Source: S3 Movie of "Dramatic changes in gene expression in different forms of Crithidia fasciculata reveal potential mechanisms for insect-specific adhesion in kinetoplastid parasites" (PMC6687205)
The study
C. fasciculata is a single-celled kinetoplastid parasite of mosquitoes. It occurs as flagellated swimming cells (nectomonads) and as rounder, attached cells with a very short flagellum (haptomonads), which also stick to culture surfaces. The authors compare the two forms in culture and in the mosquito hindgut, using microscopy and RNA sequencing.

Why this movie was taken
It is part of the basic description of adherent cells in culture. The authors call a group of cells that arose from one adherent cell or a pair a "rosette". Cells (CfC1 strain) were allowed to adhere to a poly-L-lysine-treated dish for 2 h, washed three times to remove swimmers, given medium and sealed under a coverslip. Live differential interference contrast, single greyscale panel, no fluorescent marker shown. One frame about every 2 min for about 4 h; printed clock is h:min:s. No scale bar.

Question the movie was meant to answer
How do individual cells in a rosette behave over several hours, including whether, when and how they divide, change shape or change position?

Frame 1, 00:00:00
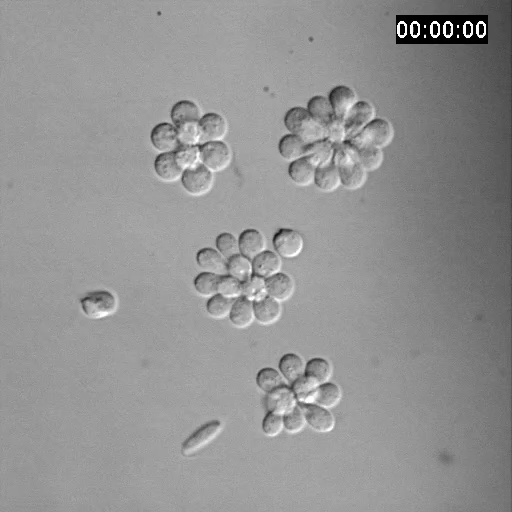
Four rosettes of *Crithidia* haptomonads sit on the dish, each a cluster of roughly eight to fifteen cells. In this form the flagellum barely emerges from the cell. From other work, its tip is enlarged and held to the surface by a hemidesmosome-like plaque, much as the parasite anchors to the mosquito hindgut lining (PMC11520290). The anchored end would then point inward and down, which fits the pear-shaped cells of the largest rosette, whose narrow ends converge on the centre while their rounded posterior ends splay outward. DIC resolves neither flagella nor plaques here, so this is inference.

If each rosette descends from one or two founders, about two to four rounds of division preceded filming and the daughters stayed put. A single frame cannot exclude cells having gathered together. Central cells overlap the ring and look raised, probably because daughters are crowded for attachment space.

Outside the rosettes are a slender cell, nectomonad-like in outline but with no flagellum discernible, a rounded cell beside the middle rosette, and an isolated, irregular ovoid cell. No cell shows an unambiguous cleavage furrow yet. The next four hours test whether attached cells divide in place, how they reshape to do so, and whether daughters stay, shift or leave.

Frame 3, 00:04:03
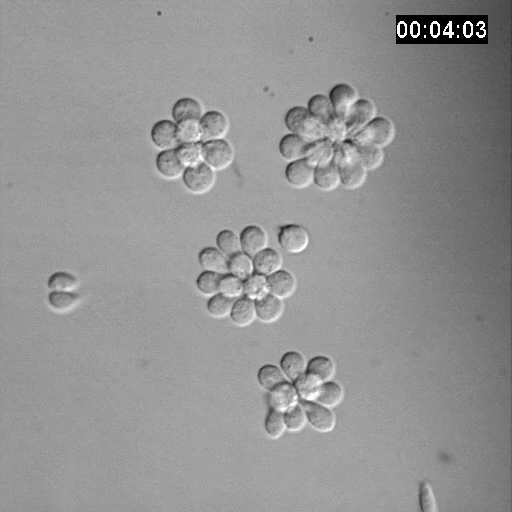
The isolated ovoid cell is dividing outside the rosettes. By 00:02:02 a straight cleft splits it into equal halves, and by 00:04:03 these are two daughters lying side by side, still in contact. This fits the lengthwise cytokinesis of trypanosomatids, in which a furrow cuts from the anterior end backward. The cell shifted by about a body length and turned as it did so, so it is loosely held or free, perhaps moved by its own flagella or by flow. The furrow may therefore already have existed at 00:00:00 but been hidden by the viewing angle, and two minutes is not a measure of cleavage time.

The slender cell has left its place, and similar cells appear beside two rosettes and are gone two minutes later, which supports their being swimming nectomonads. Whether they escaped the washes or were released by rosettes is unknown.

Rosette cells keep their number and arrangement, as firm anchoring predicts; one marginal cell of the lowest rosette looks slightly longer, possibly just tilted.

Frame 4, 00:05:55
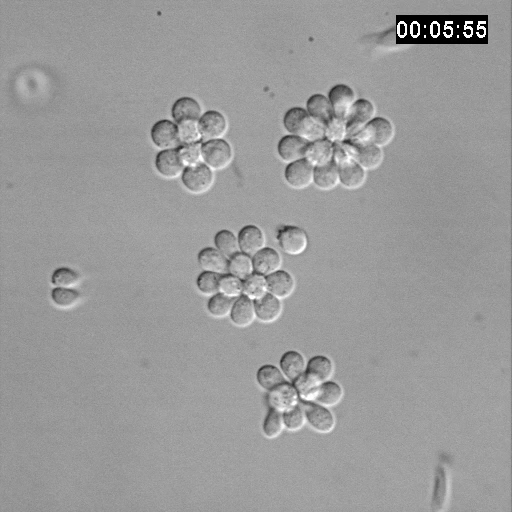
The largest rosette keeps its cells in place, but one raised inner cell changes its pose. At 00:04:03 it lay obliquely, as an elongated body crossed by radial grooves; now it shows a round, granular face. Most simply, it has pivoted upright on its anchored anterior end, so that we look down on its posterior. A flexible attachment would allow this without release. True rounding, perhaps before division, or a small focus change could look similar, and no furrow is visible.

The two daughters outside the rosettes now part along a clearer cleft and taper toward the same side. Such parallel polarity is what lengthwise division should leave, with both anterior ends facing one way. They still lie together and have shifted only slightly, so final separation is not shown.

The marginal cell of the lowest rosette remains narrow and splayed outward, with no cleft. Slender cells near the field's edges again change position, in keeping with free swimmers passing the fixed rosettes.

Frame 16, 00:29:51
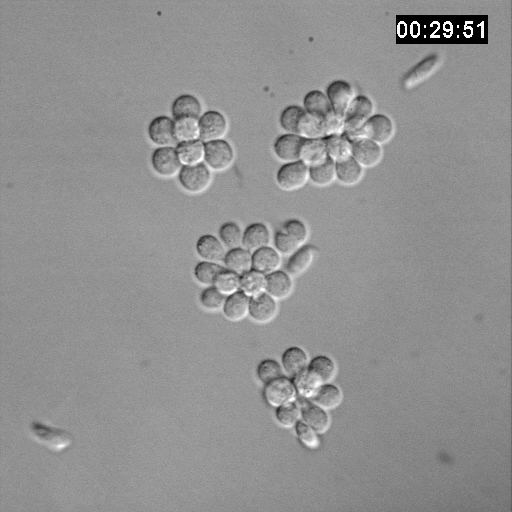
The rounded cell beside the middle rosette is now entering cytokinesis. A notch seen by 00:21:50 has deepened into a one-sided cleft, giving a two-lobed cell that is still joined at the other end. The notch opens at the cell's dark narrow end, which has held nearly the same spot since the start while the body swung about it. If that end is the flagellar anchor, the furrow cuts lengthwise from the anterior end backward, as is usual in trypanosomatids, and an attached cell can divide without letting go. Ingression has taken at least eight minutes here, and the daughters are not yet separate.

The rosettes keep their core cells, with no clear division inside them. In the middle one, neighbours spread apart at the margin; in the lowest, an inner cell leaned outward at 00:25:50 and then righted itself. Such leaning and return supports pivoting on a flexible anchor.

The narrow marginal cell of the lowest rosette was gone by 00:09:50. Similar slender cells now visit rosette edges briefly, so it may have been a lingering swimmer, not a haptomonad as I assumed; release remains possible. The free daughters, still paired at 00:09:50, had left their position by 00:13:50, their final separation unseen.

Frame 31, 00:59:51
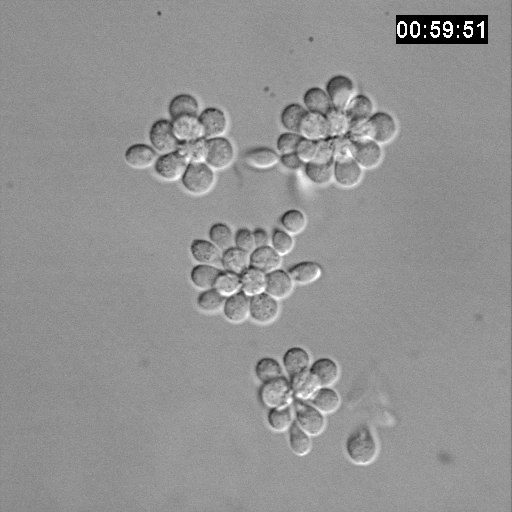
Attached cells are now dividing in place, and one division ends in release. An upper marginal cell of the middle rosette broadened by 00:43:50 and was a side-by-side pair of smaller cells by 00:49:50; both hold its place at 00:59:51. This is the first clear division within a rosette, and it shows how a rosette can grow without recruitment. The rounded cell beside that rosette also finished cleaving; its daughters splay apart but still touch, their narrow ends staying close together.

The largest rosette's lower-left corner cell elongates and by 00:51:50 to 00:53:50 carries a groove along its whole length. About two minutes later two slender half-cells lie apart at the margin, and by 00:59:51 the corner is empty except for an out-of-focus slender body. Both daughters therefore appear to have come out as narrow, swimmer-like cells that let go within about ten minutes, though no flagellum is resolved. From other work, rosette cells can divide into either two attached cells or two swimmers that leave (PMC11520290). The left marginal cell just above does the former: it broadens, notches and is now two small cells that stay.

The earlier note that slender cells only visit briefly needs amending: narrow cells now persist at three rosettes for 16 minutes or more, blunt ends outward, probably docked swimmers beginning to adhere. A broad, notched free cell near the lowest rosette may be starting to furrow.

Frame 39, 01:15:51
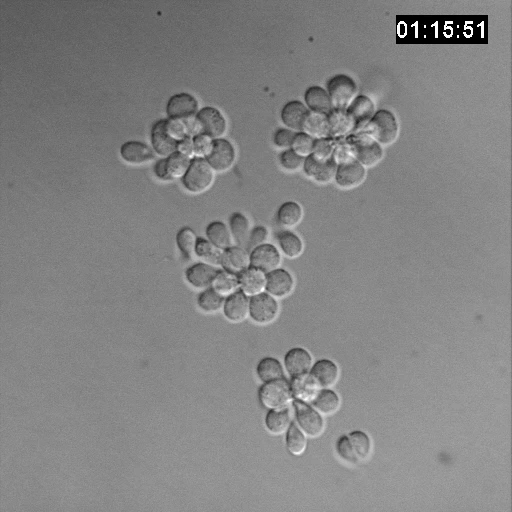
Several attached cells of the upper-left rosette are now dividing close together in time. The lower raised inner cell develops a central cleft by 01:07:51 and is two small lobes by 01:15:51; the upper one also becomes two-lobed, and a lower marginal cell now looks like an overlapping pair. Near-synchrony would fit a recent shared ancestor, but one rosette cannot prove clonality, and complete separation is not resolved. The raised cells divide without leaving the centre, probably still anchored.

In the middle rosette, the earlier daughters lengthen and splay apart, as if pivoting on separate anchors. The notched free cell by the lowest rosette furrows deeply; its halves still lie together.

Docking looks more reversible than I suggested: the narrow cell on the middle rosette's flank stayed until 01:07:51, then was gone by 01:09:51, and another stayed at the largest rosette for only minutes. Others persist at the upper-left and lowest rosettes, and a new one joins the middle rosette, so lasting adhesion remains possible.

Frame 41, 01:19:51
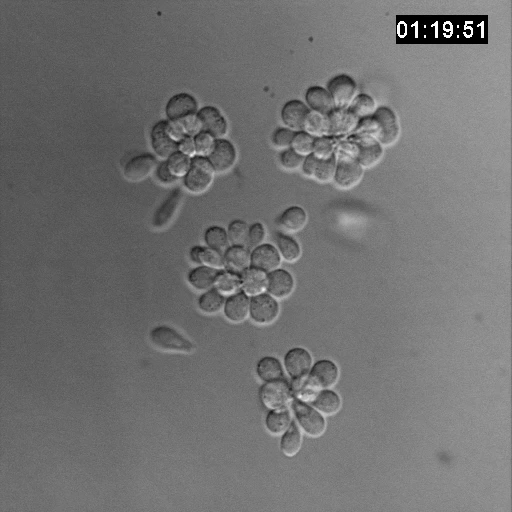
Loosely held cells are turning over while the rosettes stay anchored. The deeply furrowed free cell beside the lowest rosette was gone by 01:17:52, so its separation is unseen, and it probably swam or drifted off still joined or just split. The narrow cell on the middle rosette's upper-left flank left between 01:17:52 and 01:19:51. Slender tapered cells then lie near the middle and upper-left rosettes, but two-minute sampling cannot say whether either is that cell. The persistent cell on the upper-left rosette bends near its narrow inner end, then swings downward without losing its place, as a flexible tether would allow.

Attached cells may be continuing to divide. The granular cell at the middle rosette's left margin now looks like two overlapping bodies, and the lowest rosette's raised inner cell shows separate lobes; tilting could mimic either. The middle rosette's upper marginal cells look shorter and rounder, more probably pivoted upright than remodelled within four minutes.

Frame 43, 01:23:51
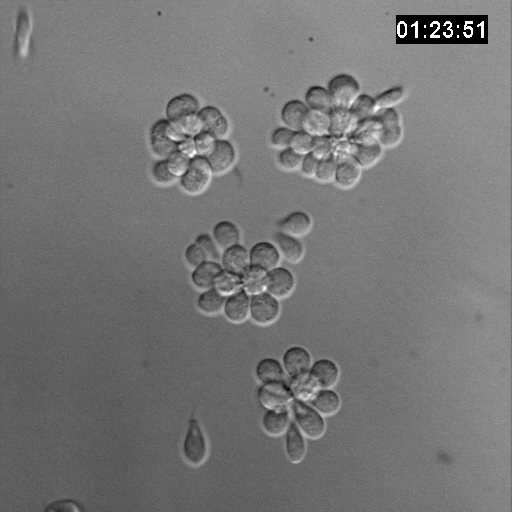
Attached cells keep dividing in place while some daughters leave. In the largest rosette, a broad lower marginal cell resolves into two smaller side-by-side cells, and in the lowest, the broad left cell develops a groove running toward the centre, probably an early lengthwise furrow. That rosette's raised inner cell again looks like one granular body, weakening my earlier reading of separate lobes as division.

The middle rosette has two fewer cells along its upper margin. Their places are those of the splayed daughters of its first division, which had already narrowed; one slender body remains at 01:21:51 and none at 01:23:51. They held on for about half an hour after splitting, so division can release cells as well as enlarge the rosette, although the exits fall between frames. The granular cell at the left margin, suspected of dividing four minutes ago, is now two narrow bodies side by side, so another such pair is probably forming. Of the touching pair beside the rosette, one cell briefly becomes a small bright disc, then lies flat again, consistent with tipping on its tether.

Both narrow cells at the upper-left rosette are gone by 01:21:51, so even prolonged docking was reversible. A free cell by the lowest rosette now shows a thin filament at its narrow end, probably a flagellum, supporting nectomonad identity and an anterior taper.

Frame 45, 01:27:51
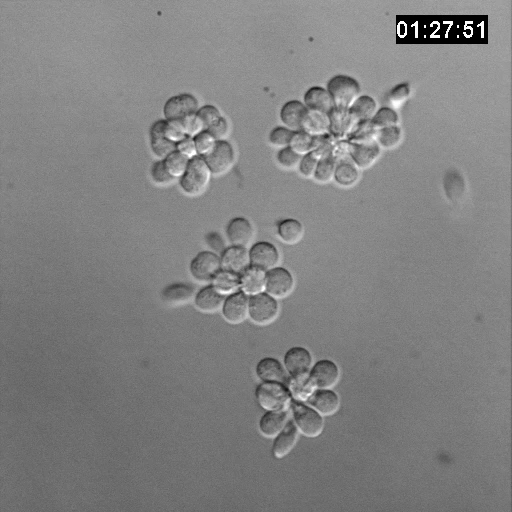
Attached cells keep dividing within rosettes, with daughters leaving one and staying in another. In the largest, a broad cell at the right margin gains a notch by 01:25:51 and is two small cells side by side at 01:27:51. Its outward, posterior end opened late, as expected if the furrow started at the hidden anterior end. In the upper-left rosette, the upper right marginal cell now has a small second lobe, perhaps an early furrow.

The pair beside the middle rosette has finally parted. One daughter's place is empty by 01:25:51, when a blurred slender cell lies against its sibling; two minutes later that slender cell is gone too. It may be the departing daughter or a visitor, but one daughter has left while the other remains as a round cell.

The middle rosette's granular left cell has become two separate slender cells, splayed apart at 01:25:51. Only one, out of focus, keeps its place at 01:27:51, while a slender cell lies just outside the left margin. The pair narrowed and began to leave within about eight minutes of the first doubled outline, so this was probably another division into two swimmers.

The lowest rosette's narrow cell swings first to one side and then the other about its inner end, supporting a flexible tether. Its grooved neighbour has not split.

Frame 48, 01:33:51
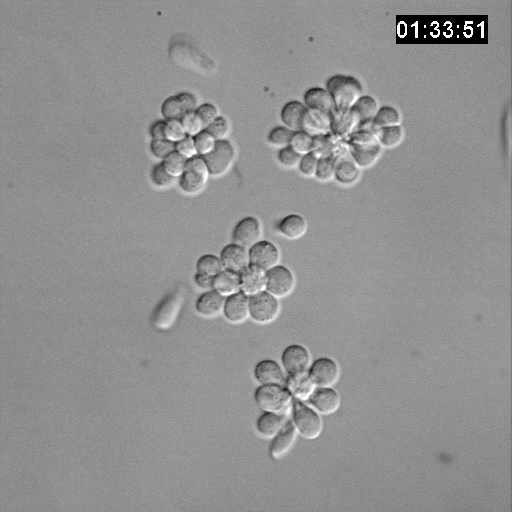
Several attached cells of the upper-left rosette are now dividing nearly together, this time in its outer ring. The left marginal cell, long and undivided at 01:27:51, is two lobes by 01:33:51; the top cell is also two-lobed, and the small lobe of the upper right cell has become a similar-sized neighbour. With the earlier central divisions, this strengthens the case for related cell cycles, though shared ancestry remains inference and final separation is unresolved. The large right marginal cell is still undivided, so synchrony is only partial.

In the largest rosette, the top cell now looks like two overlapping bodies, probably dividing. In the middle rosette, a small lobe buds into view beside the upper left cell by 01:31:51 and is distinct at 01:33:51, so that cell is probably cleaving into two. The last of the narrow pair from the granular cell was gone by 01:29:51, so both of those daughters left that rosette.

The lowest rosette's narrow cell swings across and back without leaving, still apparently tethered. Its grooved neighbour remains a single body, leaving an early furrow unproven.

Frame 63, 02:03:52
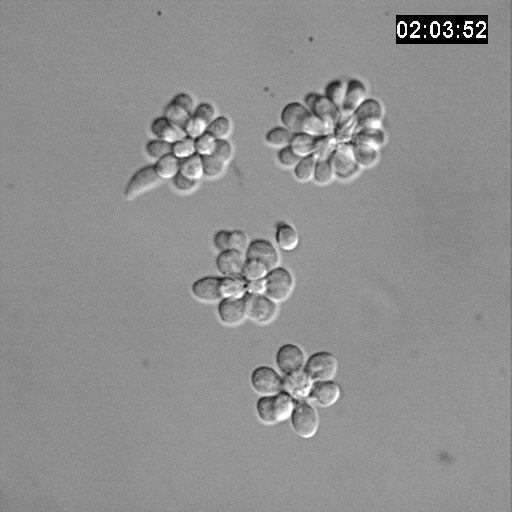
Attached cells are now giving rise to pairs of daughters that both lengthen and leave. The two-lobed cell at the middle rosette's left margin is a separate pair by 01:43:52; the upper daughter is slender at 01:47:52 and gone two minutes later, and the lower then becomes pointed and slender and is gone by 02:01:53. The largest rosette's right-hand pair, newly split at 01:27:51, lengthens with both outer ends splayed while a common inner point holds; both are slender by about 01:46 and gone by 01:51:52. Daughters thus remodel into nectomonad-like cells within about 15 to 25 minutes, probably growing a flagellum, though none is resolved. Some narrow cells I called docked swimmers may therefore have been departing daughters. A lower left cell of the upper-left rosette, one of the pair formed there earlier, has lengthened markedly since 01:47:52 but remains in contact.

Other daughters stay: the middle rosette's raised central cell splits into two by 01:43:52. Its top cell broadens, notches at its outer end by 01:53:52 and becomes two-lobed. The upper-left rosette's large right cell notches at its outer edge but is still joined.

The lowest rosette loses two outward cells by about 01:50, its narrow cell and a lower-left marginal neighbour. Its grooved left cell has meanwhile become two overlapping lobes, so the groove was probably an early furrow.

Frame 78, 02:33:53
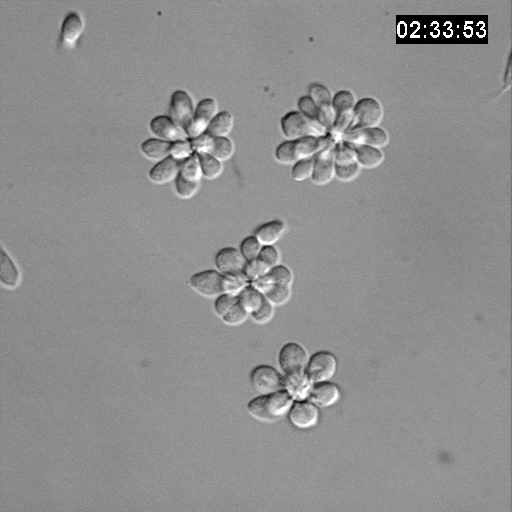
Daughters are leaving the rosettes as elongated cells while other attached cells keep dividing. The largest rosette's left marginal cell lengthens and tapers outward from 02:03:52 to 02:19:53, swings out of line, appears as a bright disc, probably tipped on end, at 02:23:53, and is gone from the margin by 02:33:53. Both cells of the top pair also extend, and both places are vacated by about 02:26, with blurred slender cells beside them before the rosette closes into a compact ring. The upper-left rosette's long cell leaves by 02:09:52, while its sibling stays for now. The halves of the middle rosette's two-lobed top cell separate by about 02:12, narrow and are gone by about 02:18. This strengthens the link between reshaping and release, presumably through flagellar growth and loss of the attachment plaque. A free cell at the field edge bears a thin filament, probably a flagellum.

In the middle rosette the upper-right cell has split, and the right and lower-left cells are now two-lobed, a loosely synchronous round. The upper-left rosette's large right cell also completes its cleavage and both daughters hold their places. Marginal cells in the middle and lowest rosettes become pointed, perhaps preparing to leave.

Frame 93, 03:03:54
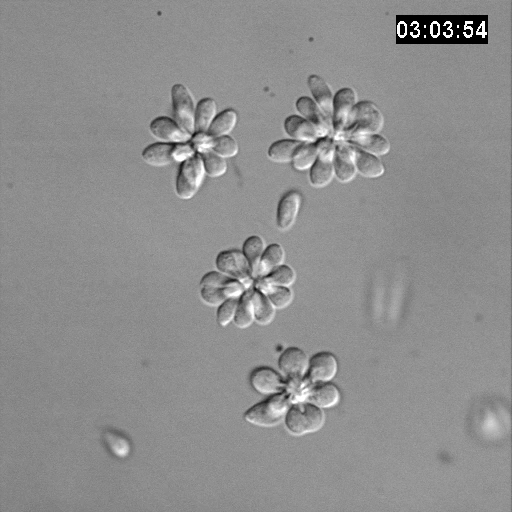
Attached cells complete another round of division in the middle rosette. Its right and lower-left two-lobed cells have become separate neighbours, all still in place, although the outermost lower-left daughter is narrowing by 03:03:54. I suggested the pointed left cell might be preparing to leave; instead its tip rounds off from about 02:47:54, and by 03:03:54 a lengthwise cleft divides it, so a pointed posterior does not by itself predict release. In the lowest rosette, the bottom cell broadens and is now two-lobed but still joined, notched at both its outer and its centre-facing edges.

Elongation again precedes departure in the upper-left rosette: its lower-left cell, sibling of the long cell that left earlier, lengthens by 02:53:54 and is gone by 03:03:54. Its top cell and two in the largest rosette also extend outward, probably remodelling toward swimmers.

The cell beside the middle rosette carries a faint filament, probably a flagellum, at its narrow end, clearest at 02:43:53 and 02:53:54. From 02:57:54 its body swings round to point away from the rosette, but the narrow end stays at the spot it has held since its birth. It is therefore still tethered. An attached cell with a visible flagellum may be regrowing one, or may be held near the flagellar base, where swimmers first adhere in other work (PMC11520290).

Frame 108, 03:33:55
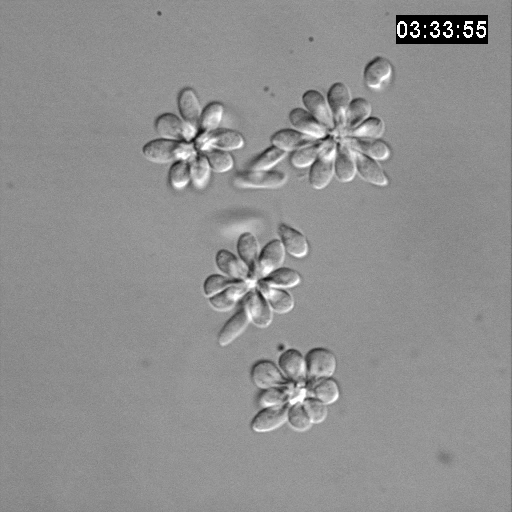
Attached cells are still dividing in place while elongated cells leave three of the rosettes. In the middle one, the narrowed lower-left daughter is gone by 03:17:55, when a slender cell lies just below. Its sibling then stretches steadily and at 03:33:55 projects well beyond the ring, so both products of that division follow the same course. The upper-left rosette loses its long top cell, which lifts out of focus at about 03:20. Its upper right cell lengthens, then tilts out of focus at about 03:28 and leaves its place by 03:33:55. The largest rosette's elongated top cell is gone by 03:19:54, again after extension.

The lowest rosette's two-lobed bottom cell becomes two neighbours by about 03:19:54, and its left-hand pair also separates clearly. The upper-left rosette's large bottom cell becomes a side-by-side pair, and the largest rosette's broad upper-right cell resolves into two smaller cells. The lowest rosette's pointed cell stays and becomes blunter, so pointedness again fails to predict departure.

The solitary cell beside the middle rosette remains held at the same spot by its narrow end, while its rounded body swings from pointing away from the rosette to lying beside it. The faint filament, probably its flagellum, leaves that end at 03:13:54 and 03:23:54, moving freely although the cell does not let go.

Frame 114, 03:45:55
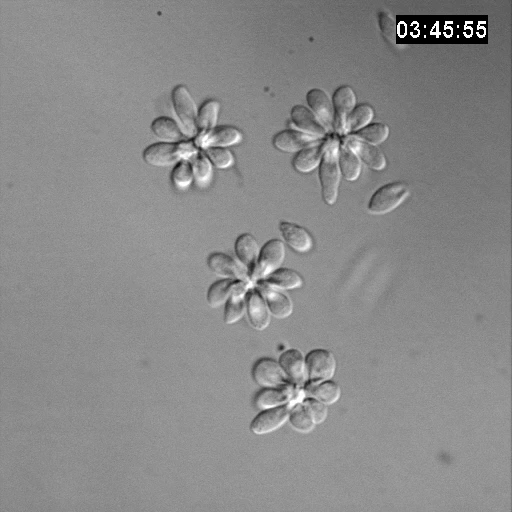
Anchored cells of the largest rosette continue to remodel and leave. Its pointed lower-right cell extends further by 03:35:55; a defocused slender cell takes its place, first pointing outward, then downward, and is gone by 03:41:55. This is the closest view yet of elongation leading to release, though a passing swimmer could mimic part of it. A lower marginal cell is already following, stretching into a long taper between 03:39:55 and 03:45:55, so the shape change takes only minutes.

Settling may also continue. A free cell beneath that rosette appears at 03:35:55 and from 03:37:55 pivots about a nearly stationary narrow end, which now shows a groove, perhaps an early anterior furrow. The tethered cell near the middle rosette likewise swings and returns.

The middle rosette's slender projecting cell left by 03:35:55, so both daughters of its lower-left division have now gone, about an hour after that cell cleaved. Its left-hand daughters, by contrast, spread apart and stay. A swimmer bearing a clear flagellum crosses at 03:39:55. The lowest rosette is essentially unchanged.

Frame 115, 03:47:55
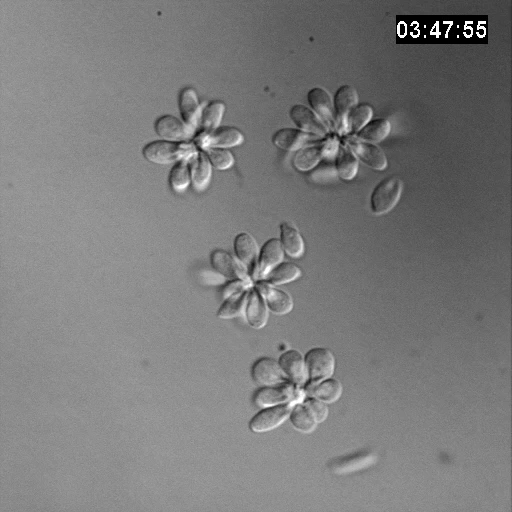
Elongated cells are probably letting go of the largest and middle rosettes. The largest rosette's lower marginal cell, a long taper at 03:45:55, no longer projects outward; a defocused slender body lies crosswise where it was, with a short granular stump nearer the centre. Most simply, the cell has lifted and turned as its anterior hold loosened, but it could be tipped on a surviving anchor and overlapped by a swimmer.

In the middle rosette, the left daughter is replaced by a blurred, outward-pointing body, and its lower neighbour becomes pointed, so I may have been too quick to say both daughters stay. The upper-left rosette's long top cell looks shorter, more likely tilted or overlapped by a blurred passer-by than remodelled in two minutes.

The solitary cell near the middle rosette swings about its fixed narrow end again, still tethered. The grooved free cell turns too, but its grooved end now shifts, weakening my pivot reading; its furrow has not clearly advanced. The lowest rosette is unchanged.

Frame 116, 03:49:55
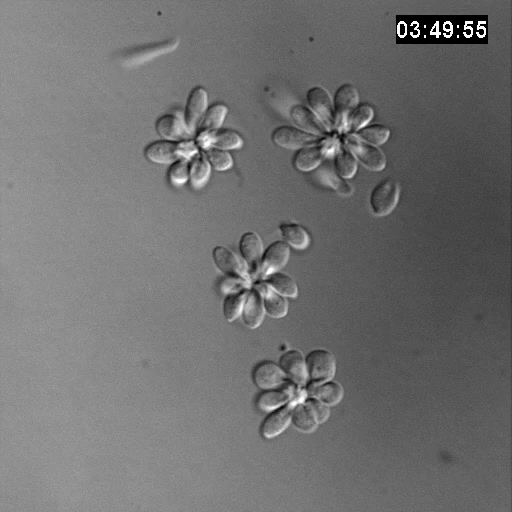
The rosettes hold their anchored cells while bodies swing on them, and the two-minute change is mostly pose. The slender body beneath the largest rosette has not swum away: it now lies obliquely, its outer end sharper and its inner part blurred under the ring. This favours a cell still partly held, though a second swimmer pausing there could look the same, so release remains unproven.

In the middle rosette the blurred outward-pointing body is gone, leaving a short in-focus cell at the left margin. It may be the daughter tipped upright, so my doubt about both daughters staying was perhaps premature. The pointed neighbour below is blunt again. The upper-left rosette's top cell regains its full length, confirming that its shortening was tilt or overlap.

The solitary cell swings again about its fixed narrow end. In the lowest rosette, the lower-left cell pivots downward with its inner end in place, while the squarish upper-right cell stays broad and uncleaved, possibly nearing division. The grooved free cell's furrow has not clearly advanced.

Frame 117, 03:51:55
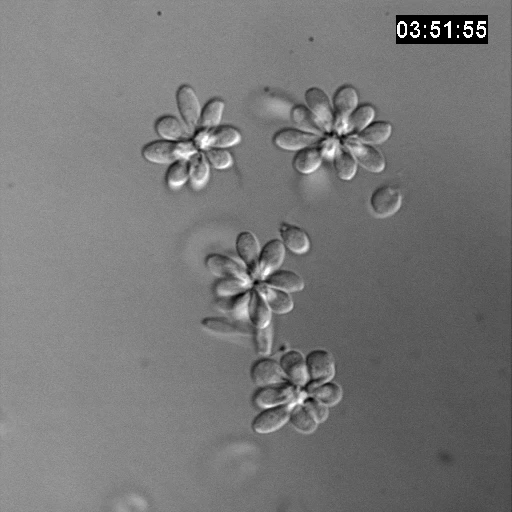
The rosettes keep their anchored cells while slender cells come and go around them. Beneath the largest rosette, the oblique body has left the focal plane and only a faint blur remains, so it has either let go or tipped up on a surviving hold; release is now likelier but still unseen.

Two slender cells appear below the middle rosette, one pointing sideways and one reaching toward the lowest rosette. Their sudden arrival fits swimmers pausing there, since most of the ring is intact. Its lower-left cell has blurred, however, so that cell may be lifting or overlapped. The left cell lies long again, supporting my reading that it had tipped upright and that both daughters stayed.

The grooved free cell now looks round and undivided, with a small notch at one edge. This further weakens an early furrow; the groove may have been its flagellar pocket region, or tilt may hide it. The solitary cell remains tethered by its narrow end, and the lowest rosette's lower-left cell swings back outward.

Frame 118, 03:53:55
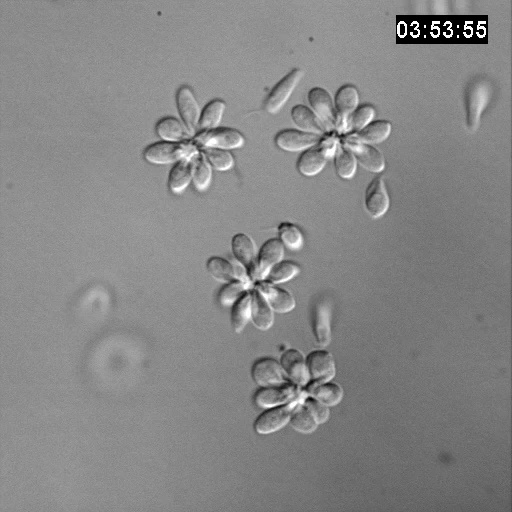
The rosettes keep their anchored cells and no division visibly completes, while swimmers pass among them. The faint blur beneath the largest rosette is gone, making it likelier that its elongated cell was released, though its exit remains unseen. Both slender cells below the middle rosette have moved on, and its lower-left cell is back in focus with a pointed outer end, so it had tilted or been overlapped rather than let go.

The free cell below the largest rosette is now an undivided teardrop, so its round shape was probably an end-on view. The solitary cell still pivots about its fixed narrow end, which again shows a faint filament. If this is its flagellum, the cell keeps its hold while bearing one. Because a cell has occupied this same spot since the start, a flagellum regrowing on an attached cell seems likelier than a swimmer newly settling, though only a marker could tell.

A swimmer between the upper rosettes bears a filament at its broader end, consistent with *Crithidia*'s blunt anterior, so my general assumption that swimmers taper toward the front was too simple. The lowest rosette is unchanged.

